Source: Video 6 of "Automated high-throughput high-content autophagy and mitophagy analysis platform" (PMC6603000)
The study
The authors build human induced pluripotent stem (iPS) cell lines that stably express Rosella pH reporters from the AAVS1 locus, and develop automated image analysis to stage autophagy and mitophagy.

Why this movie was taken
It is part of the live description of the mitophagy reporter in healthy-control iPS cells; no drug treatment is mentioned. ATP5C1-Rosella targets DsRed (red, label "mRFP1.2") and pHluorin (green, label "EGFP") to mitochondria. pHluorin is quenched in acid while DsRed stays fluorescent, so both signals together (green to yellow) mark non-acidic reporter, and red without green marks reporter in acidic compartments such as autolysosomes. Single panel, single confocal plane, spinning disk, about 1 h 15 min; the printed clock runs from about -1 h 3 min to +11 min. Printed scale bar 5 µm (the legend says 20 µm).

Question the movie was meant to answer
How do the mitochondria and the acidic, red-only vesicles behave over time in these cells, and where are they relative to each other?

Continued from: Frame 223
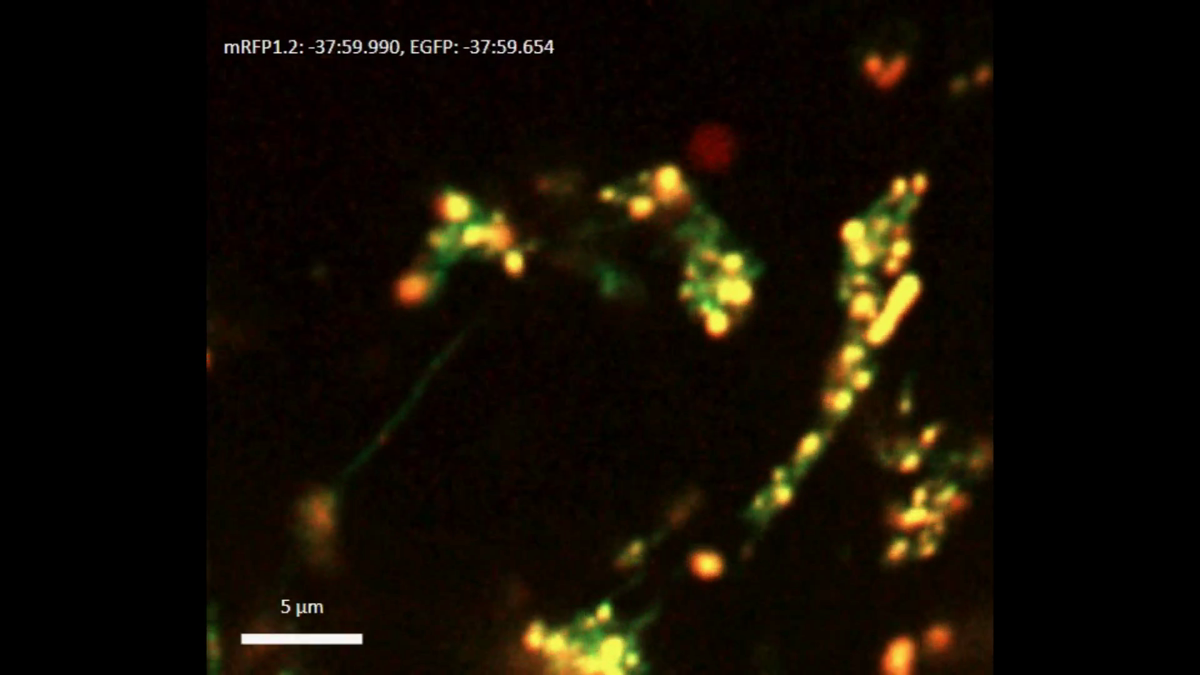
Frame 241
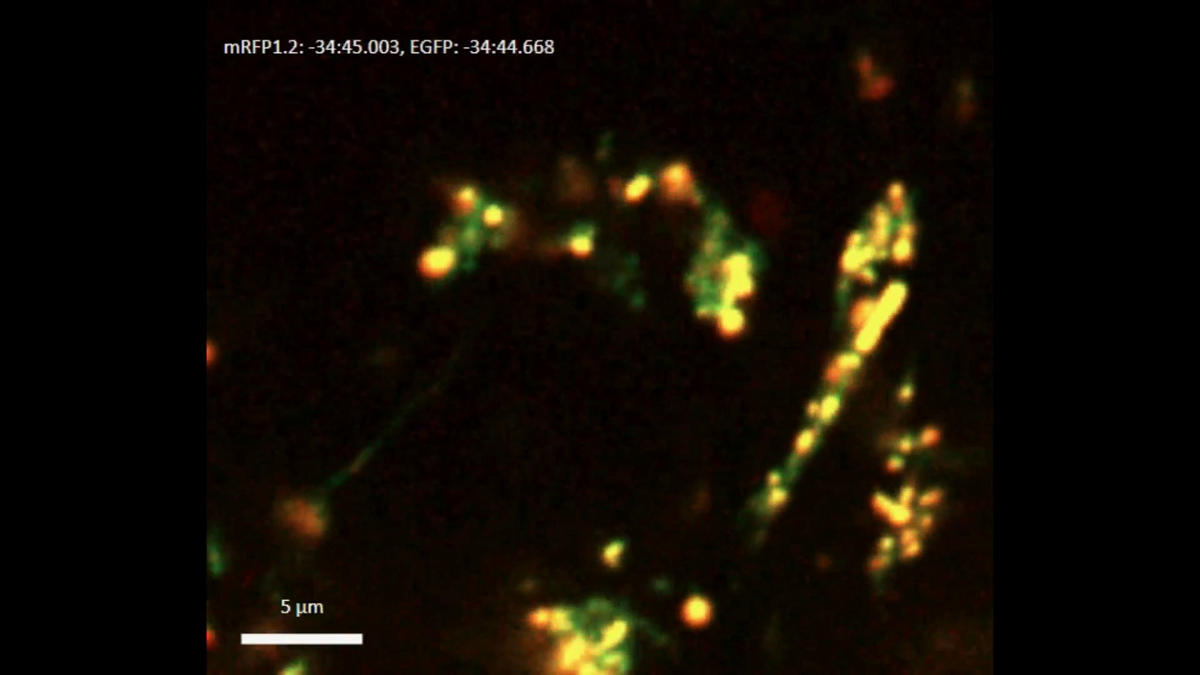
The acidic compartment leaves its place at the upper cluster and passes to the outer side of the mitochondria below it, at whose lower end its probable earlier partner sits. Almost all of the move, about 3.5 µm, happens in the 15 seconds before -37:00, so transport or a loose tether is likelier than firm anchoring to the cluster. It then comes back against the mitochondria's outer edge at -35:44, and is off it again, and dim, at -35:30. It never gains visible pHluorin; its fading and recovery in DsRed again suggest focal movement rather than digestion.

A body bright in both markers leaves the arc's left limb and travels nearly 3 µm along the inner side, about half of it in the last 75 seconds, probably a mitochondrial fragment carried along the cytoskeleton.

The body below the neighbouring strand regains pHluorin by -35:59, so its late DsRed dominance did not mark lasting acidification. In that strand, the mitochondria thin out above the rod, and a rounder body ends up against it, turning DsRed-dominant. The rod keeps both signals, so contact alone shows no mitophagy.

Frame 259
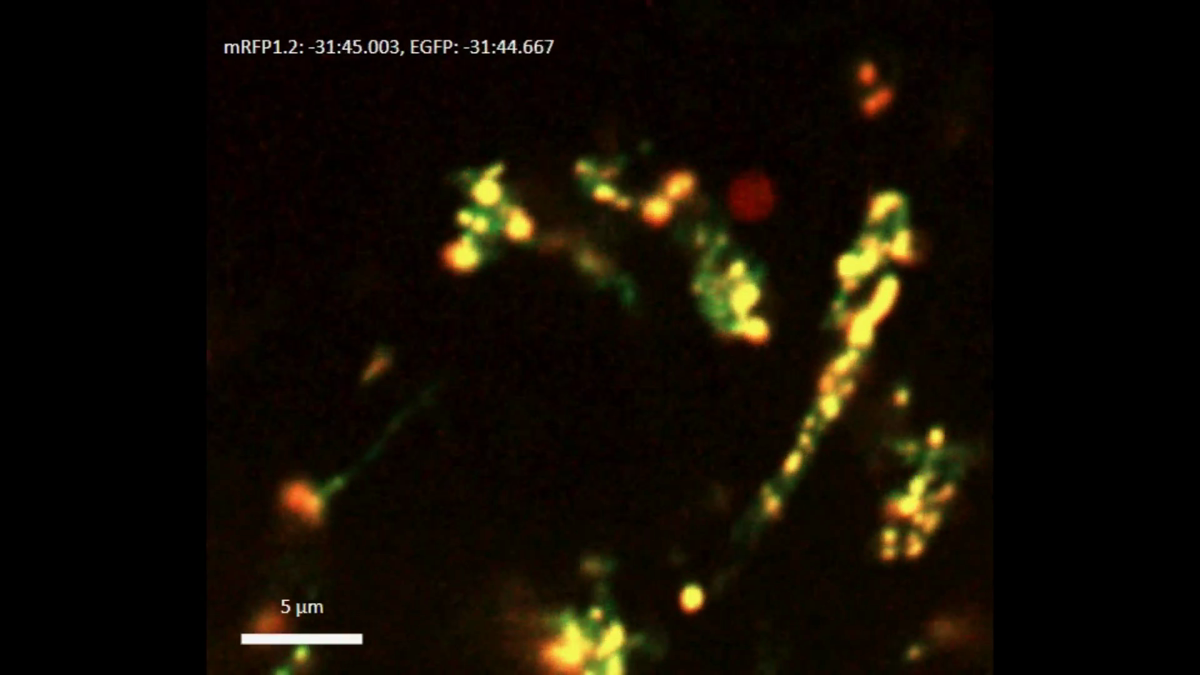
The acidic compartment stays acidic without merging with the mitochondria around it. It drifts back roughly 0.8 µm toward the upper cluster, mostly before -34:00, then holds almost still about 1 µm short of contact. So its passage toward the strand below was brief, and it is probably confined locally. It stays about 1.9 µm wide with no visible pHluorin, while its DsRed recovers, dips at -32:15 and recovers again, as expected of focal bobbing rather than digestion.

The round body against the rod loses its DsRed dominance by -33:14 and ends unresolved from the rod's thickened lower end. This weakens any case for acidification there; mitochondrial fusion is possible, but overlap looks the same.

The travelling body inside the arc fades in both markers, probably leaving the plane, as pHluorin-rich mitochondria lengthen beside it. The lower-left body brightens and becomes DsRed-dominant beside the pHluorin-rich tubule, which could be an acidic vesicle touching a mitochondrion; contact alone does not show that it formed there.

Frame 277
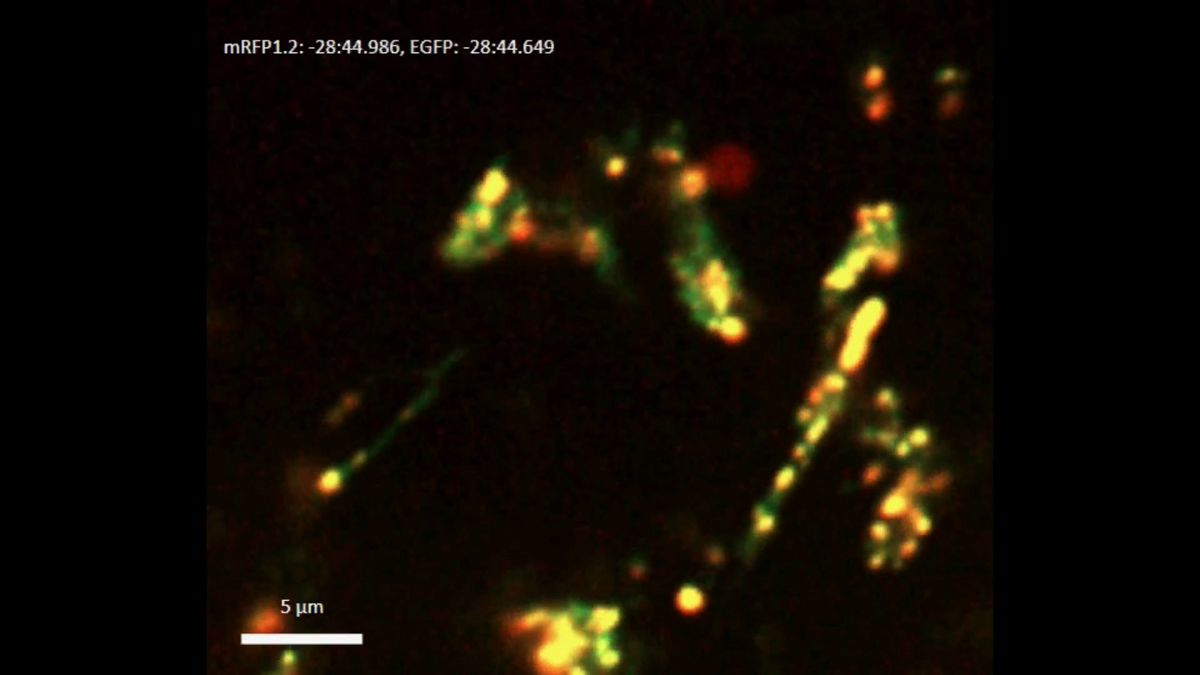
The acidic compartment makes contact with the upper cluster again, and does so abruptly. Until -29:59 it drifts less than a micrometre, its edge meeting the faint mitochondria just below it around -31:15 to -30:44. By -29:45, within 15 seconds, it has moved about 2.6 µm to touch a body carrying both signals in the cluster. By -28:44 it has drifted back by about 1.5 µm, but their edges still touch. Quick movement after near-stillness suggests brief transport or a tether tightening. It shows no visible pHluorin, and its partner is not clearly acidified, so this second kiss-and-run-like contact gives no evidence of full fusion.

The lower-left body resolves into two by -30:44: a DsRed-dominant vesicle and a body bright in both markers at the tubule's end. The vesicle then blurs away while the tubule stays attached to the other body. My earlier single body turning DsRed-dominant was therefore probably two overlapping bodies.

A DsRed-dominant body also appears beside the rod but is gone by -30:14. The rod later straightens and keeps both signals, again showing no acidification from proximity.

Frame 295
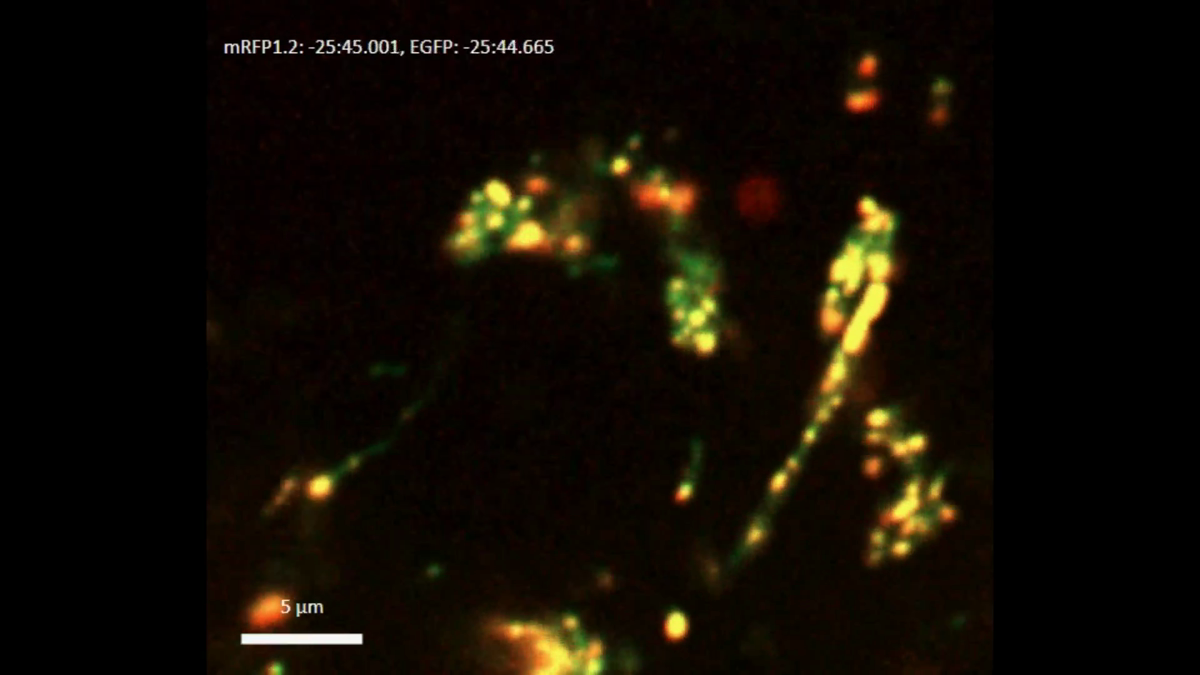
The acidic compartment ends its second encounter with the upper cluster. It still overlaps or touches the body there at -27:14, pulls clear by -26:15, and ends about 1.5 µm away, so contact lasted at least about two minutes. It stays round, about 1.9 µm wide, with no visible pHluorin, and did not merge with its partner. The partner group becomes strongly DsRed-dominant, mainly in the last 30 seconds. Acid or content passed during contact could do this, but the shift follows separation and the bodies have also rearranged, so a newly exposed acidic vesicle is equally plausible.

In that same half-minute, mitochondria in the arc's left limb and beside the rod resolve into rounder beads while the lower-left tubule fades. Fragmentation is possible, though a small focal change could explain all three. The rod keeps both signals as a DsRed-rich body appears alongside.

A body with a short, pHluorin-rich tail sharpens below the arc, probably a swollen mitochondrial tip moving into the plane.

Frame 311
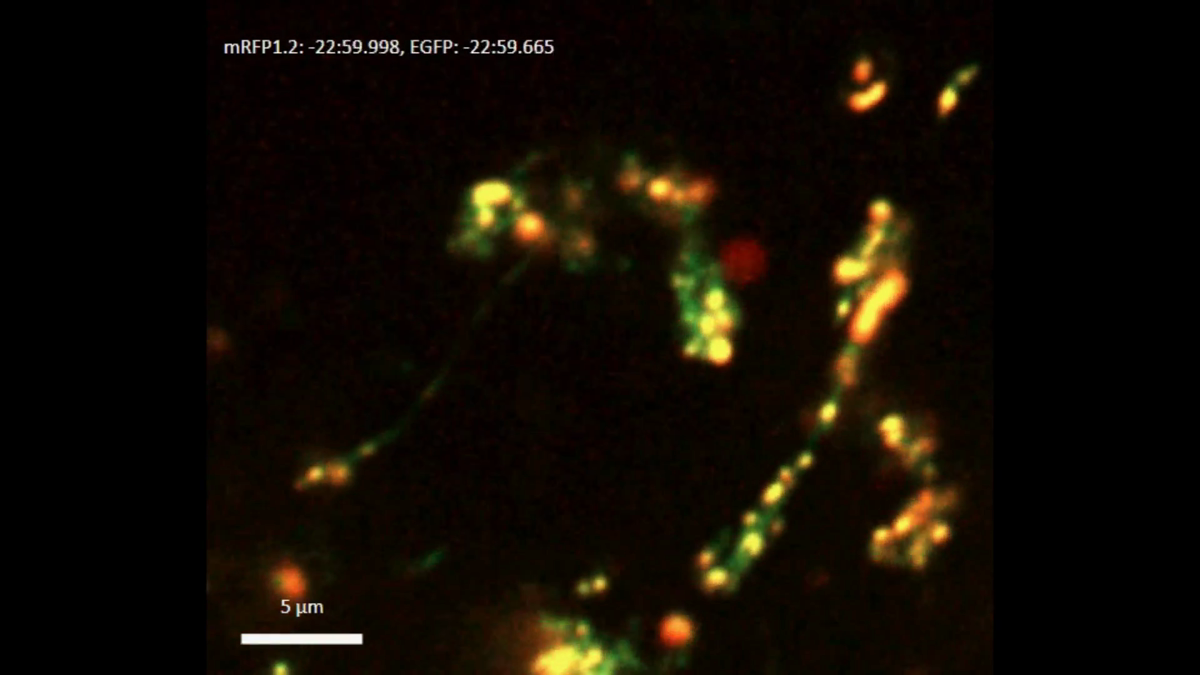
The acidic compartment swings out past the mitochondria below the upper cluster and comes back to rest on them. It dims by -25:14 while moving, and at -24:29 it lies faintly between this network and the rod's strand, about 4.5 µm from its start. It is barely visible until it returns sharply at -23:29 and touches the mitochondria's outer edge by -22:59, about 2.7 µm from its start. Loss and recovery again favour focal bobbing over digestion. It shows no visible pHluorin, and the mitochondria show no acidification at contact. Its probable earlier partner lies farther down, so this touch is with the network above it.

The upper cluster partly regains pHluorin by -22:59, weakening the idea that its last contact left it acidified. The rod becomes progressively DsRed-richer after -24:15, qualifying my view of it as stably non-acidic. However, the body below the strand and a nearby mitochondrial cluster shift the same way late on, so a focal change is likelier than simultaneous acidification.

The lower-left tubule again spans about 10 µm to the arc, so its earlier fading was probably defocus, not fragmentation.

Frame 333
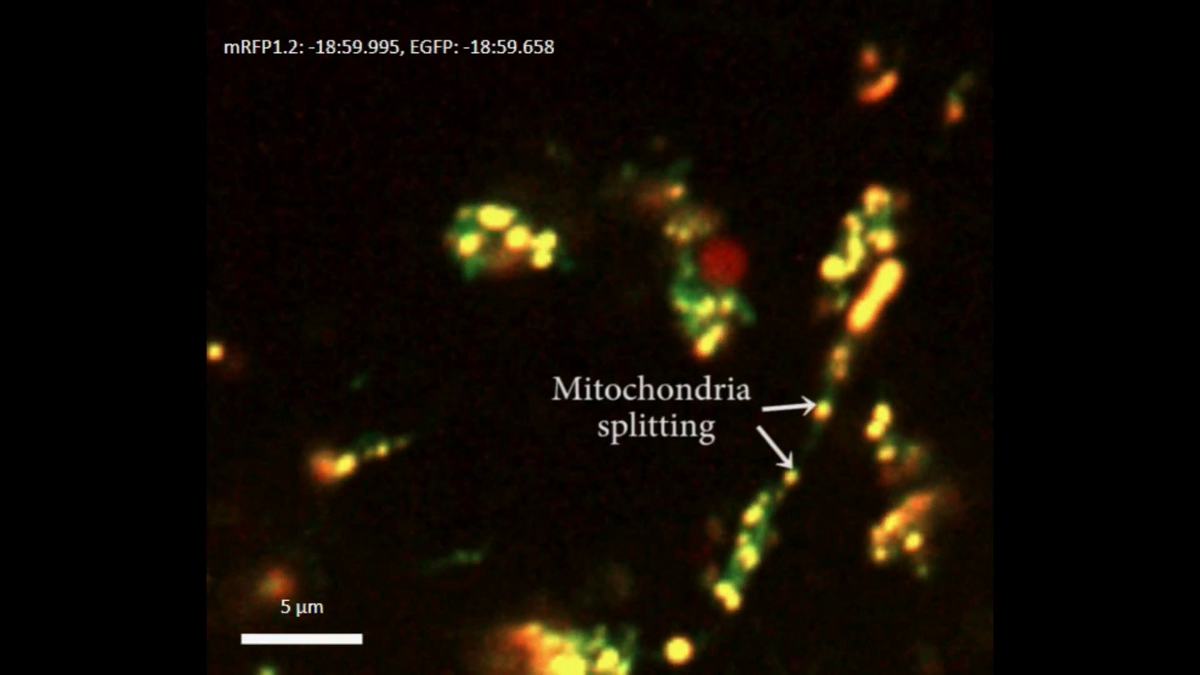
The mitochondrial strand stretches at one point but has not yet visibly parted, which the authors label "mitochondria splitting". Two beads move from about 2 to 3 µm apart by -21:59, joined by a thin pHluorin-rich bridge. They reach about 3.8 µm at -19:44, when the bridge is at its thinnest and faintest, then spring back to about 3 µm, and by -18:59 the bridge is traceable from bead to bead and brighter again. Pulling along the cytoskeleton probably thins the tubule; in other cells, Drp1 then cuts such constrictions. A recoil with the bridge still in place is what an elastic tubule does when a pull relaxes, so it is not evidence of a cut. Both beads keep pHluorin, so the stretching has not visibly led to mitophagy.

The acidic compartment slides about a micrometre down the network's edge, jumps back over 2 µm within 15 seconds, almost vanishes at -20:45, then returns and ends against the network, still without pHluorin.

The body below the strand regains pHluorin by -21:59 and the rod by -18:59, so neither was lastingly acidified.

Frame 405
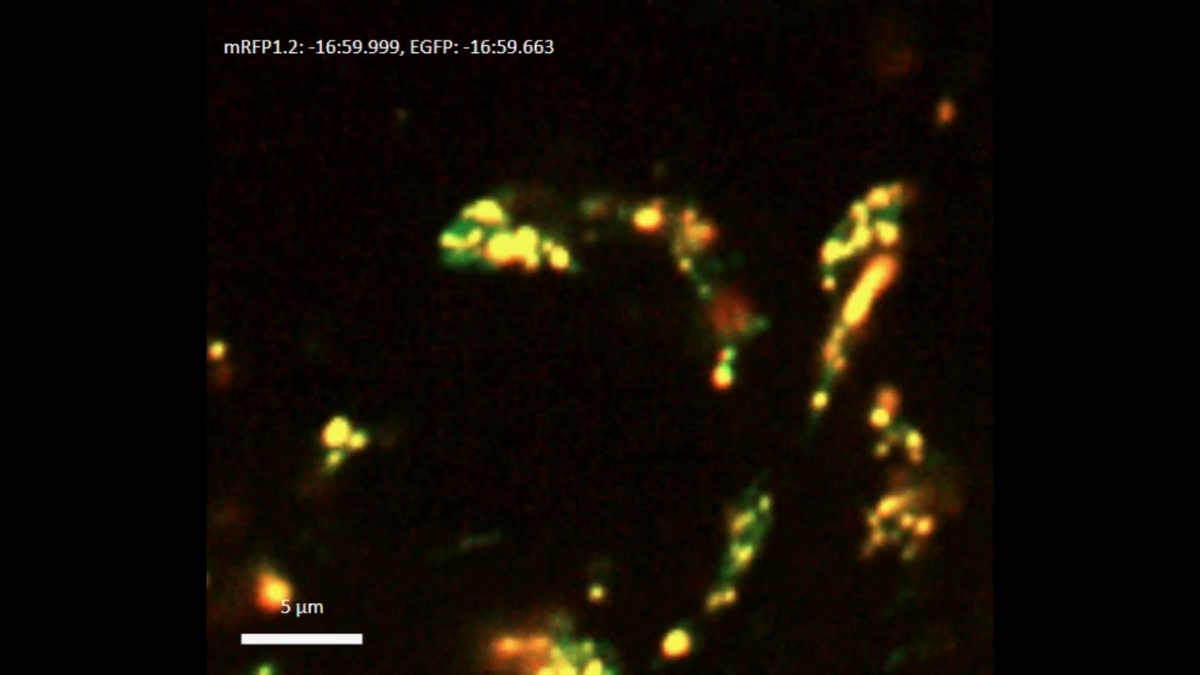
The stretched mitochondrial strand now probably breaks. The bridge stays visible between its beads, which sit just under 3 µm apart, until -17:45. It almost fades out at -17:30 as they reach 3.3 µm, and by -17:15 dark cytoplasm interrupts it at 3.9 µm; the gap between beads is 5 µm by -16:59. The lower bead does nearly all of the moving, about 2 µm in 45 seconds, while the upper one holds its place. This is what a tubule under tension does when it is cut, although the last position could belong to a neighbouring bead. Each side keeps a faint pHluorin-rich tip pointing across the gap. A very thin connection or one out of plane is still possible. Both halves keep pHluorin, so neither is visibly entering mitophagy. The rod now tapers into the beads of the upper half, which supports it being a mitochondrion of that strand.

The acidic compartment ends about 2 µm farther down, among the thinned mitochondria above a body carrying both signals. It is dimmer in DsRed, and its slightly mixed edge is more likely overlap than neutralisation or fusion.

The lower-left tubule is replaced by a compact cluster, through retraction or loss of focus.

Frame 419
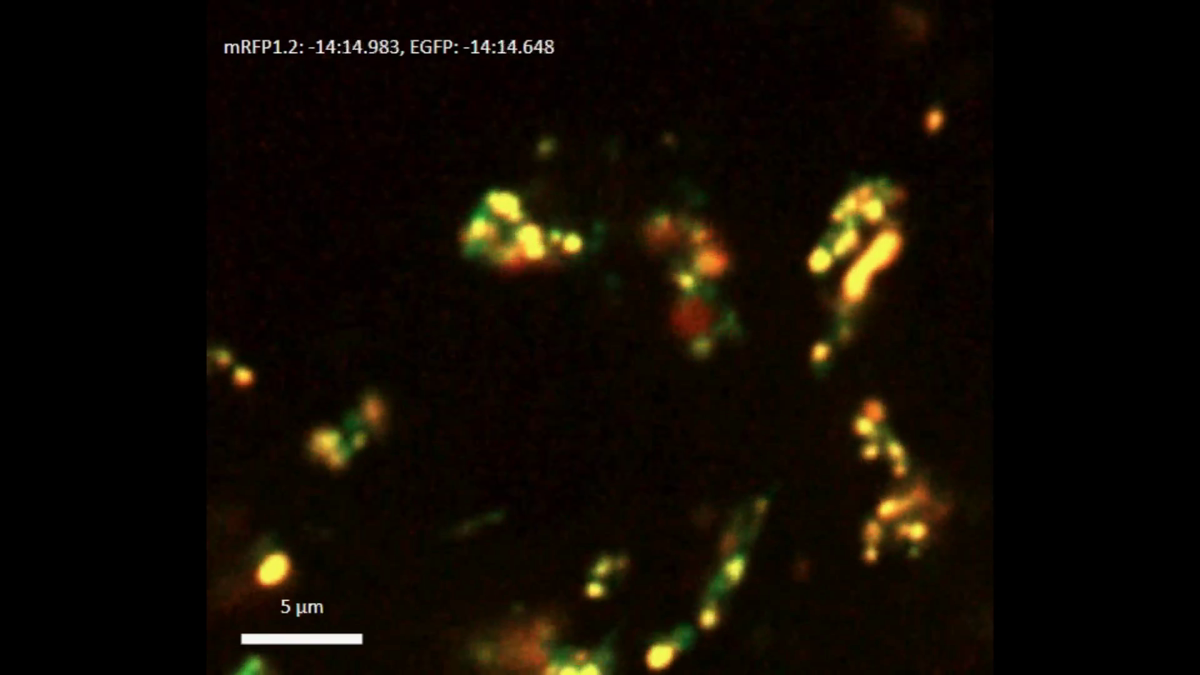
The broken mitochondrial strand keeps pulling apart. The bead at the tip of the upper half recedes about 2 µm over the interval, fastest around -15:30, and the distance between facing beads grows from just under 5 to nearly 7 µm. The tip's faint pHluorin-rich tail shortens into a rounded cap, as expected of a free tubule end retracting. With no reconnection, a completed split becomes more convincing. Both halves keep pHluorin, so neither shows a turn toward mitophagy.

The acidic compartment meets the body below it, probably its old kiss-and-run partner. They touch by -16:29; the acidic body nearly vanishes at -15:45, and by -15:15 a spot carrying both signals overlaps it. At -14:30 it is a clean DsRed disc about 2 µm wide, with only a dim body at its lower edge. Cargo uptake is possible, but the dim body still carries both signals, so partial defocus fits at least as well.

The lower-left cluster spreads into two bodies linked by pHluorin-rich material, suggesting rearrangement of a still-connected mitochondrion.

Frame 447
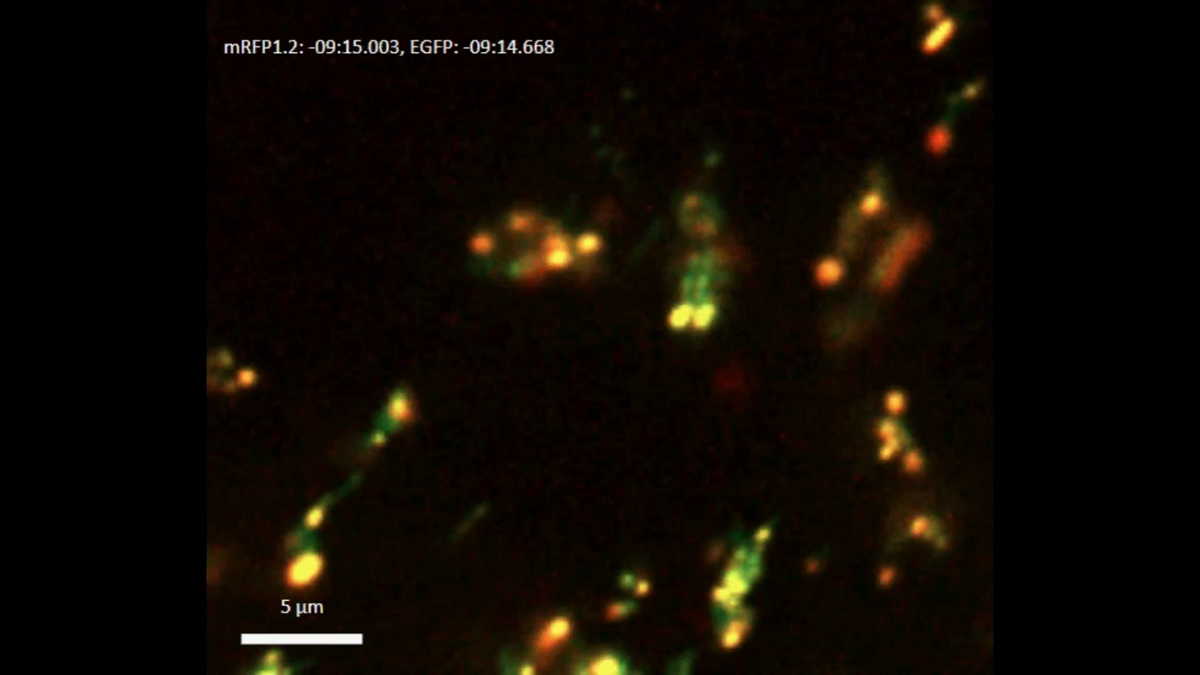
The acidic compartment completes another long touch-and-part encounter. A body carrying both signals moves round from its lower edge to its side by -12:29 and stays pressed there through -10:59. By -10:15 dark cytoplasm separates the acidic body from a pair of bright bodies at the network's lower end, and by -09:15 it has moved about 2 µm from its -10:59 position. Probably the same partner ends bright in pHluorin, so several minutes of contact caused no visible acidification or full fusion. The compartment's DsRed fades as it leaves, probably through defocus.

The rod turns DsRed-dominant after -12:29 but keeps its elongated shape, while its strand blurs and the arc's upper-left mitochondria later shift the same way. Focal change is likelier than acidification of a whole 3 µm rod. At the upper right, a body on a pHluorin-rich tail turns strongly DsRed-dominant in the last minute, a possible mitophagy candidate that needs following.

At the lower left, a beaded tubule nearly 8 µm long links two bodies by -09:15, through extension, fusion or entry into the plane. The split strand shows no reconnection.

